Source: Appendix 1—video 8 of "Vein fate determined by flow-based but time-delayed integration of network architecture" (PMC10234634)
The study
The authors film living vein networks, either whole or close up on single veins. They measure vein radius and work out the fluid flow inside the veins, to ask what governs how individual veins behave over time.

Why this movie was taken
It is one of three whole-network recordings (specimen #3). The network grew overnight in the dark from microplasmodia on nutrient-free 1.5% agar, was trimmed, and was imaged from 1 h later with a 1x objective. No drug or genetic change is described. It is a single bright-field view with no fluorescent marker; darker means less transmitted light, which the authors use to measure vein radius. Vein walls contract rhythmically, with a period of about 1–2 min. The caption gives 6 s per frame, but the printed clock (h:m:s) runs from 0:00:00 to 0:14:58 over about 450 distinct frames, nearer 2 s each, so the true timing is uncertain. Stated scale 12.26 µm per pixel, possibly for the original images rather than this file; no scale bar.

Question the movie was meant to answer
How, if at all, do the veins in different parts of a whole network change over time?

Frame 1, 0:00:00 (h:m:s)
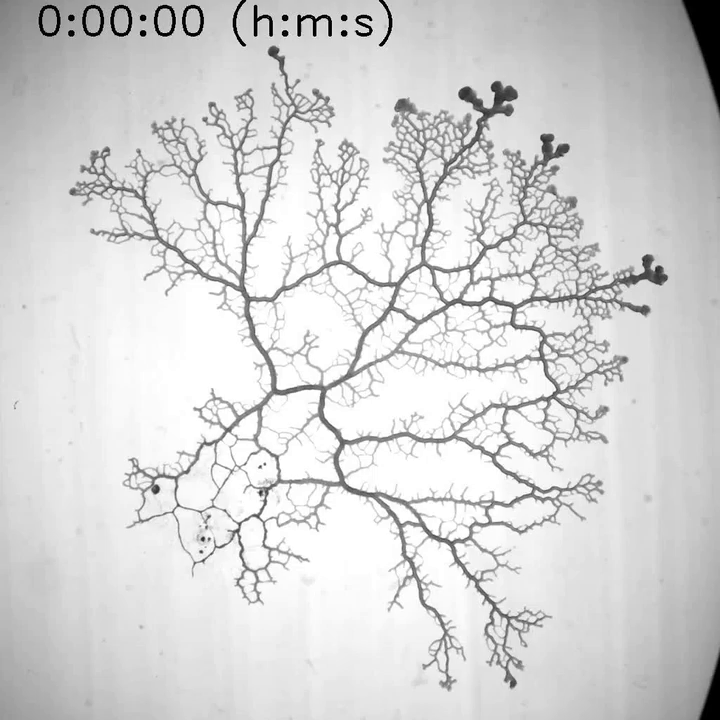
The organism is a single giant cell: a *Physarum* plasmodium, whose many nuclei share one cytoplasm that runs through a network of tubular veins. From other work, each vein has a gel-like wall with an actomyosin cortex around fluid endoplasm. Rhythmic contractions of the wall, coordinated across the network, drive the fluid back and forth, carrying nutrients, signals and cell mass. Veins can also widen, shrink or disappear more slowly than they contract, and the movie asks whether and where this happens when the cell has no food and must redistribute its own material.

The network is already hierarchical. A few thick trunks meet near the centre and feed long branches, which divide into fine meshes and many short dead-end twigs. Cytoplasm is unevenly distributed: swollen lobes at several upper and right-hand tips absorb the most light, so they are probably thick, fluid-filled advancing fronts, while most lower tips end in thin branches. At the lower left, thin, sharply outlined veins enclose sparse meshes with dark spots, perhaps an older or partly emptied region. The fine side branches and parallel routes give the cell many veins it could keep or lose. One frame cannot show contraction phase, flow direction or which veins are changing.

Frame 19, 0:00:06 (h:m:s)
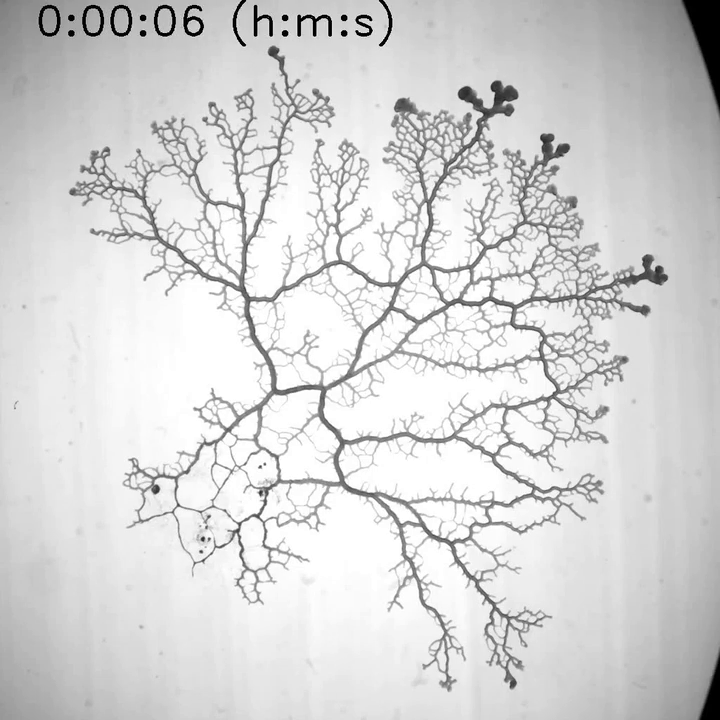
The cell is already shifting cytoplasm unevenly, although its architecture is unchanged: no vein opens or closes. The leftmost of the large upper lobes absorbs about 17% more light than at the start, and its neighbour about 8% more, so both are probably thickening. The left trunk and the vein to the far-left tips have also filled, by about 7–8%, while the left-hand lower branch has lost about 6% and the mesh behind the right-hand lobes about 5%. The right-hand lobes have not gained.

Filling in one region while another drains is what a contracting network of nearly constant volume should do: the actomyosin cortex squeezes some veins while others relax and receive the endoplasm. Flow itself is not visible. The interval is 6 s by the printed clock but about 18 s at the caption's frame rate, so it could be a small or a substantial part of a 1–2 min cycle. Changes this small may reverse, and do not yet show which veins the cell will keep.

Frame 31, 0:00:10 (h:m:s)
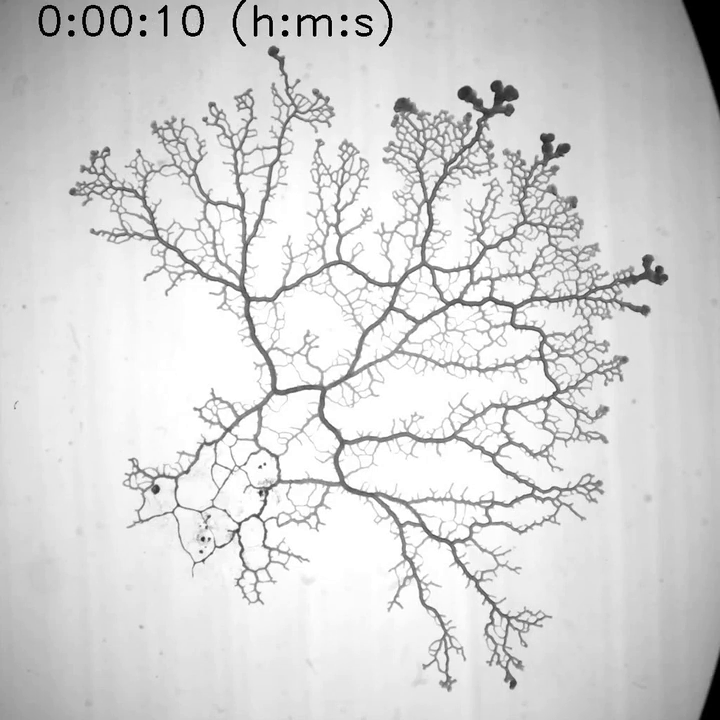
The plasmodium keeps filling its periphery. The leftmost of the large upper lobes gains another 9% in absorption, the other upper and upper-right lobes about 5% each, and the far-left and bottom tips start to darken by about 6%. The right-hand lobes still hold steady. Most veins that could supply this lose only 1–2%, and the left-hand lower branch about 3%, so every vein and mesh link stays connected.

Small losses spread over a long network can fill a few compact tips, so the cell can move a noticeable volume without any vein visibly narrowing. The left trunk has stopped filling, which suggests the earlier inflow there has ended. By the printed clock this is 10 s into the recording; at the caption's 6 s per frame it is about 30 s, up to half a contraction cycle. The lobes could therefore be in the filling phase of one stroke, and these frames cannot tell that from lasting growth.

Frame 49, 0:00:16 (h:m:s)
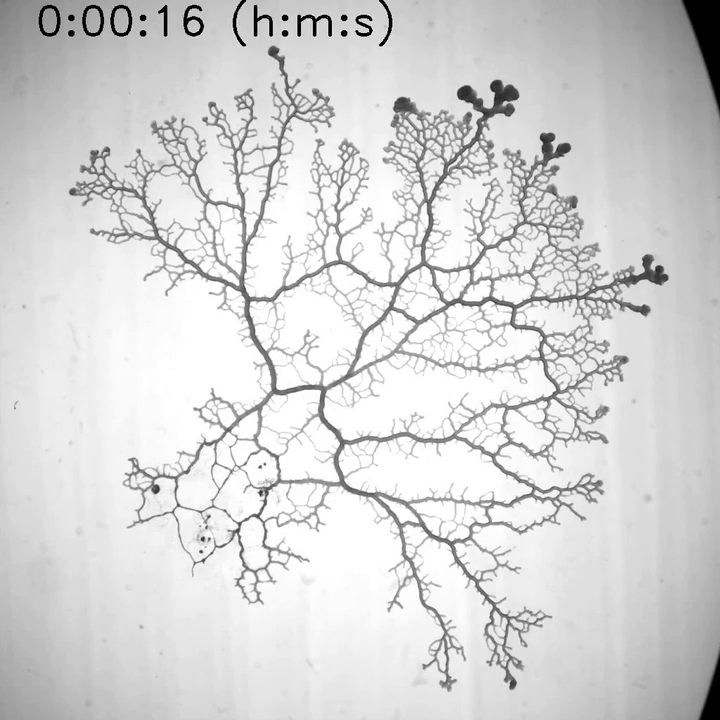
The right-hand lobes now join the others in filling. They gain about 7% in absorption after holding steady, while the upper and upper-right lobes gain another 6–10% and tips at the bottom and lower left darken too. The veins between are slowly giving up volume: the long link across the right interior loses about 6%, the vein to the upper-right lobes 4–5%, and the trunks 1–3%. Connections stay intact.

The lobes thicken more than they advance: their outlines move by a pixel or two at most. In other work, *Physarum* fronts extend and retract with shuttle streaming and migrate at up to a few centimetres per hour (PMC7810851), so little net advance is expected over so short a time. The cell is probably squeezing endoplasm from its interior toward its edge, with regions joining at different moments, as a contraction wave would produce. Flow direction is inferred, and the next relaxation could still return the fluid.

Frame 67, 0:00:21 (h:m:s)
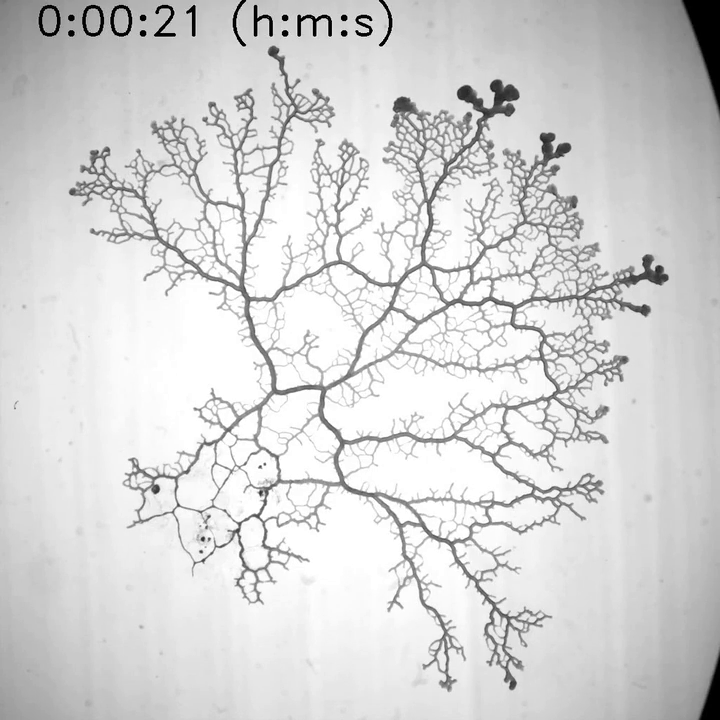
The plasmodium's interior now contracts together. The central trunks, the left trunk, the arch between the left and upper trunks and the inner right-hand vein all lose about 11–14% of their absorption within this interval, after changing by only a few percent in the preceding one. Meanwhile tips around the margin fill: those at the bottom and upper left gain 5–10% and the large upper lobes another 3–4%. The outer part of the upper trunk, next to its lobes, barely narrows.

A narrowing shared by the core, with filling at the edge, fits a coordinated squeeze that drives endoplasm outward. In other work, circumferential actin in the tubes constricts and relaxes to drive such peristaltic streaming (PMC13635908). The change in width is less than a pixel, so it shows as paling rather than as narrower outlines. Since the start, the leftmost of the large upper lobes has gained about half its initial absorption and the other large upper lobes about a quarter. Whether the cell keeps this mass there depends on what returns when the core relaxes.

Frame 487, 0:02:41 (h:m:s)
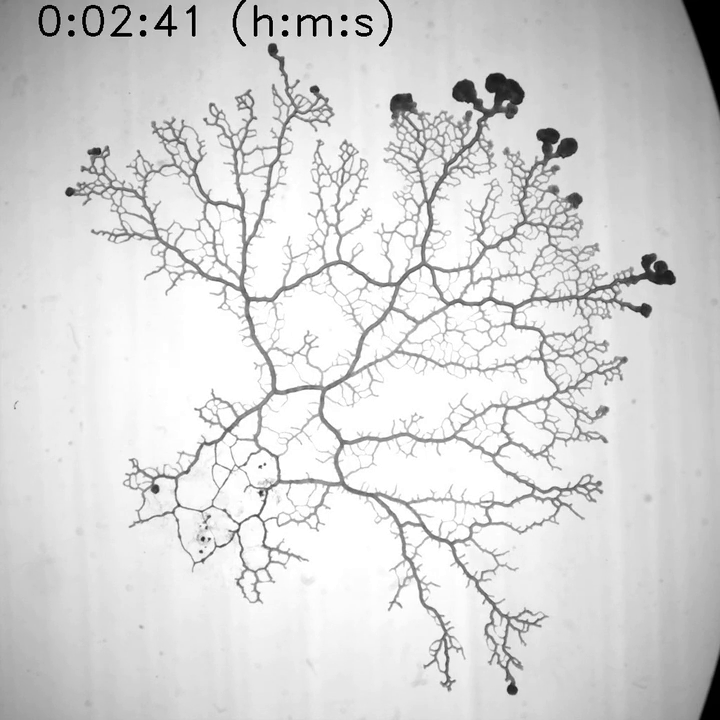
The starving plasmodium is now moving cytoplasm into a few favoured tips. The upper and right-hand lobes have roughly doubled their absorption and pushed outward by up to roughly ten pixels (about 0.1 mm at the stated scale). They stay large through the latest 20 s on the clock, so this is net gain, not one stroke.

The donors are regional. Fine veins in the right interior have lost over a quarter of their absorption, and those in the central fan and behind the lobes about a fifth; trunks and the right-hand veins have also thinned, mostly by 10–25%. Veins in the left fan, lower left and bottom have hardly changed, and almost all connections remain.

Neighbouring tips compete unevenly. At the upper left, a few compact dark tips now stand out while nearby small swellings have faded. At the bottom, one tip has rounded up and roughly tripled its absorption, while the tip of the other branch has not grown.

Probably, each contraction pushes slightly more endoplasm into the soft lobes than returns, drawn from the nearby veins. The frames show no flow, so the source is inferred.

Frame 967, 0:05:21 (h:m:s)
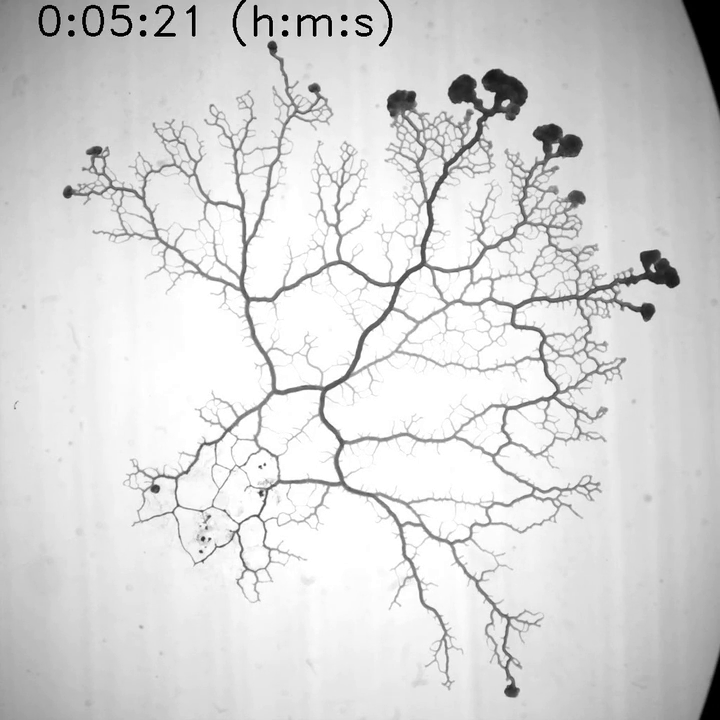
The plasmodium is now sorting its transport routes as well as its tips. The trunk from the centre to the large upper lobes has become about half again as absorbing, and the final vein to the right-hand lobes about a fifth more so. Meanwhile a short link joining these two routes has narrowed markedly, the parallel vein from the centre has paled, and side twigs and mesh veins have thinned across the left fan, the right side and the lower branches. Most remain connected, so they lose volume before they disconnect.

The network also settles into a regular pulse, about 24 s on the clock. Widening reaches the far-left vein about 6 s before the central trunk, and the upper and right-hand lobes about 7–10 s after it. This order fits a contraction wave travelling from the thinning left side toward the lobes. The trunk's gain is much larger than its pulses, so it is not a matter of phase.

The fed lobes have broadened or become scalloped, advancing only a few pixels, while small swellings at the lower right have shrunk. Probably, endoplasm from the fine veins is funnelled through the favoured trunk. In other work, tubes thicken as protoplasmic flow through them grows and thin when flow is low (PMC3935870); flow is not visible here.

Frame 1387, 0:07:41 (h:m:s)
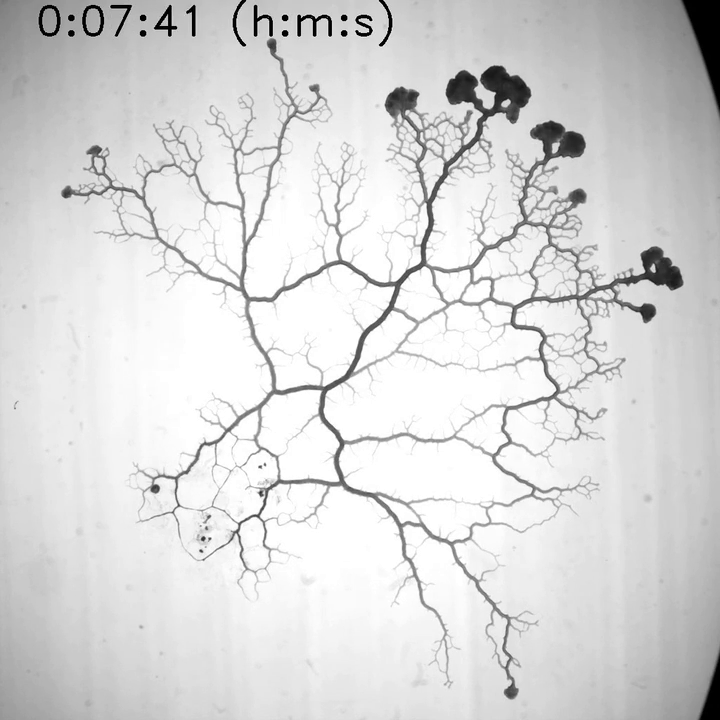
The starving plasmodium is now sorting veins within its meshes: most fine side veins keep shrinking, but a few paths among them thicken. On the right, several twigs and cross-links have faded almost to nothing, while a short connecting loop between the route to the upper-right lobes and the right-hand vein has gained over a third in absorption, and a path through the mesh behind them about a quarter. These gains persist through the latest 20 s on the clock, so size alone does not decide a fine vein's fate. At the lower left, outer loops and end twigs thin. The inner vein there looks thicker, but it is at the crest of a contraction pulse and has gained only about a tenth once the pulses are averaged out.

Probably, as neighbours drain, remaining flow reroutes into certain links, whose rising shear favours widening.

The large upper and right-hand lobes have swollen a little more, but the upper-left tips have shrunk or stayed small. The leftmost of the large upper lobes has paled slightly while its area and total absorption rise, so it is thinning as it spreads.

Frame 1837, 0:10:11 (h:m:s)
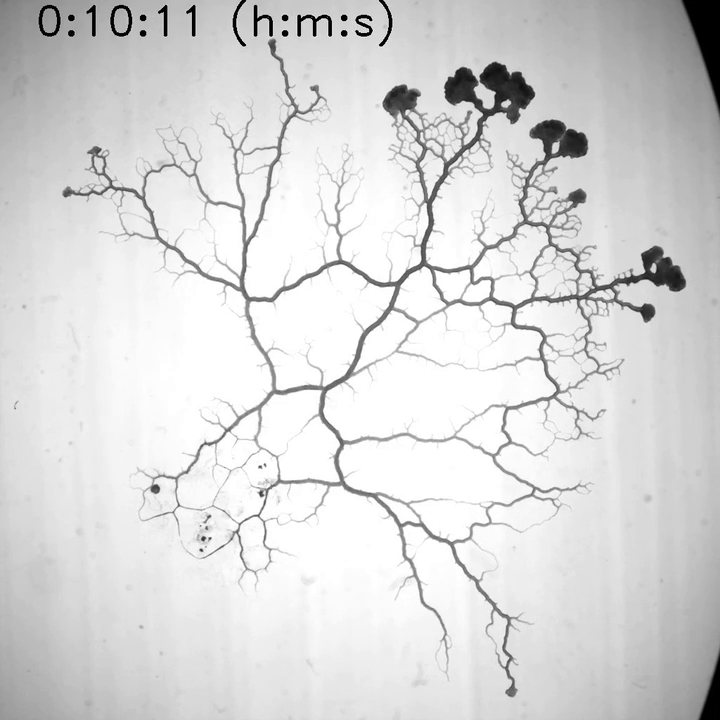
The starving plasmodium is now pruning from its ends inward. Many fine twigs in the left and central fans and on the lower branches have faded out or shortened, including the outer loop at the lower left, and the inner vein there has lost about a quarter. Small bulbs at the upper left and bottom have shrunk further, while the large upper and right-hand lobes have edged outward by a few pixels, the leftmost one included.

The cell is also choosing between routes. The short link from the upper trunk to the right-hand vein has regained about two fifths of its absorption and, with the neighbouring loop, stays thick through the latest 20 s on the clock. The inner right-hand vein they join and the path through the mesh beyond have thickened too. The upper trunk below this junction has come down by nearly a fifth from its peak, though it remains thicker than at the start, and the parallel vein from the centre has paled further. The right-hand lobes are therefore probably now supplied mainly through the upper trunk and these cross-links. Widening with flow in one path and starvation of its rival would fit, but flow is not visible.

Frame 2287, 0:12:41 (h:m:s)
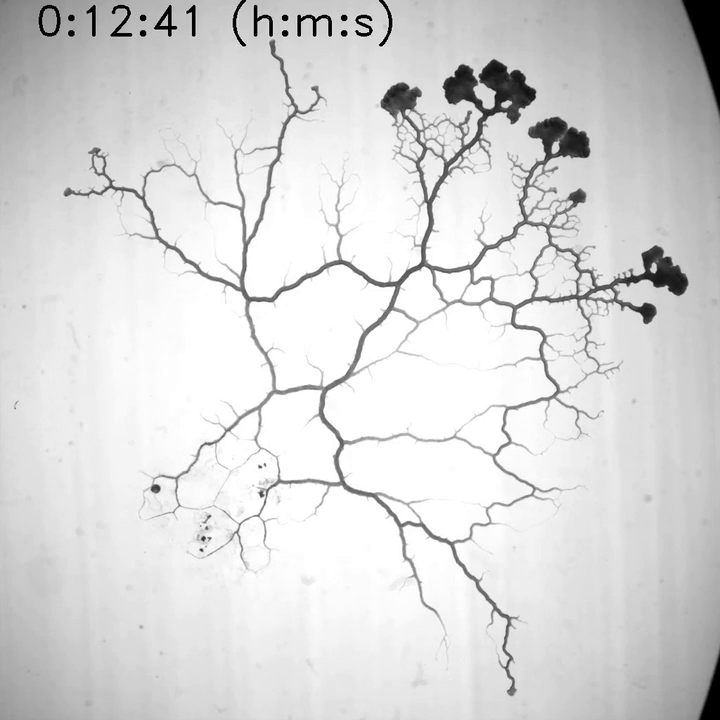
The starving plasmodium is now breaking up its interior loops as well as trimming dead ends. Most fine links between the parallel vein from the centre and the right-hand vein have vanished. That parallel vein has paled again, and at the lower right and lower left several mesh links have faded to traces or broken. Twigs in the left and central fans keep thinning, and the left-hand lower branch is withdrawing from its tip.

Location matters as much as calibre: about four fifths of the fine veins just behind the upper and right-hand lobes are still detectable, against a fifth or so in the central fan, right interior and lower right, which began equally fine. Probably the pumping lobes keep the nearby meshes perfused, while remote links carry too little flow and shear to hold their walls open, and their cytoplasm drains into the trunks.

The route to the upper-right lobes has meanwhile thickened by about a third, and the arch from the left fan to the upper trunk by about a tenth, as those lobes edge outward by a few pixels. The short link from the upper trunk to the right-hand vein and its neighbouring loop have narrowed partway, but not to their earlier minimum, so supply may fluctuate between these routes over several contraction cycles.

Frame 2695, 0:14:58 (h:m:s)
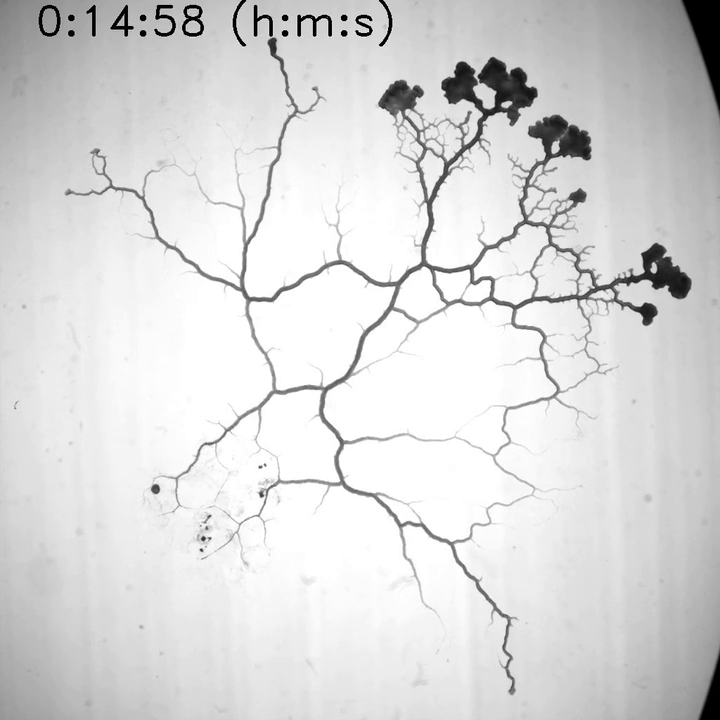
The starving plasmodium keeps dismantling remote veins while holding its main routes and favoured lobes. The last long, fine link across the right interior has broken mid-span, leaving stumps on both parent veins, so its remaining cytoplasm probably drained both ways as the wall collapsed. At the lower left, outer loops have faded to traces or gaps. The left-hand lower branch and twigs in the left and central fans are thinner or shorter, and the leftmost tips have shrunk. One upper-left tip has instead swollen and darkened, so neighbouring tips still fare differently.

The short link and loop between the upper trunk and right-hand vein have thickened again and stay so through the latest 20 s: the link is back to its starting absorption and the loop about a third above it. The right-hand lobes they lead to have gained another fifth.

Overall, remote fine veins vanish and some loops near the lobes survive or widen. Most trunks persist, but not equally: the left trunk keeps little more than half its starting absorption, although it began as thick as the upper trunk, while the arch joining the left fan to the upper trunk is as thick as ever. Vein fate therefore depends on network position, and probably flow, which remains unseen, as well as size.

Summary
A *Physarum* plasmodium is one giant cell whose contractile veins pump shared cytoplasm. This starving network moved mass from the start: within the first 21 s, the upper lobes darkened by a quarter to a half, and the core veins then lost about a tenth of their absorption together. By 2:41 the upper and right-hand lobes had doubled their absorption. By 5:21 the trunk to the upper lobes had thickened by about half and the parallel central vein had paled. Twigs and outer loops then shrank inward, interior links broke by 12:41, and by 14:58 the cell kept mainly its trunks and the routes and meshes serving its lobes. Over the movie, lobe absorption rose about fourfold while the rest of the network lost about 43%. Probably, cytoplasm from pruned veins fed the lobes, but flow is not visible and the dense lobes under-report their volume.

The veins pulse regularly from about 2:45, every 24 s on the clock at first and about 30 s after 10 min. At the caption's 6 s per frame this is about 70–90 s, matching the known period; a companion whole-network movie whose clock agrees with 6 s per frame pulses at about 100 s. The recording therefore probably lasts about 45 min.

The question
Veins do not share one fate. The upper trunk thickened (5:21), while the left trunk, which began about as thick, fell to little more than half its absorption and the parallel vein to about a third. Fine veins in the central fan, right interior and lower right almost all vanished (0:02:41, 0:10:11, 0:14:58), and most of those in the left fan, lower left and bottom did too; about 70–80% of equally fine veins behind the upper and right-hand lobes remain detectable. Near those lobes, a mesh path widened by about 40%, and a short link and loop narrowed, recovered, dipped and thickened again. So initial size does not fix a vein's fate; position does matter.

The movie answers clearly that fates differ by region, but only partly how: light absorption stands in for vein volume, and flow, shear and pressure cannot be seen.

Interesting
1. Pulses have an order. Widening reaches the far-left and lower-branch veins about 5–8 s before the central trunk, and the upper lobes mostly 8–10 s after it, so the contraction wave probably travels from the regions being pruned toward the growing lobes. The right-hand lobe's pulses ride on steady widening, so each stroke probably delivers more than returns. They seem to fade in the kymograph mainly because that line ends up inside a dense lobe: across the whole lobe they continue at about 3%, against 4% earlier. I am confident of the order for the upper lobes, less for the right-hand ones. Particle tracking in the feeding vein would test net delivery.

2. Meshes survive best behind growing lobes, while similar meshes behind weak tips disappear (compare 0:02:41 with 0:14:58). Lobes may keep nearby veins perfused, or favoured regions may grow lobes and keep veins for a common reason. I am sure of the pattern, unsure of the direction. Removing one lobe and following its mesh would separate these.

3. A long interior link lost its middle, leaving stumps on both parent veins (0:14:58). It may have collapsed where opposing flows met and shear was lowest. This is speculative; flow mapping before the break, in many links, would test it.

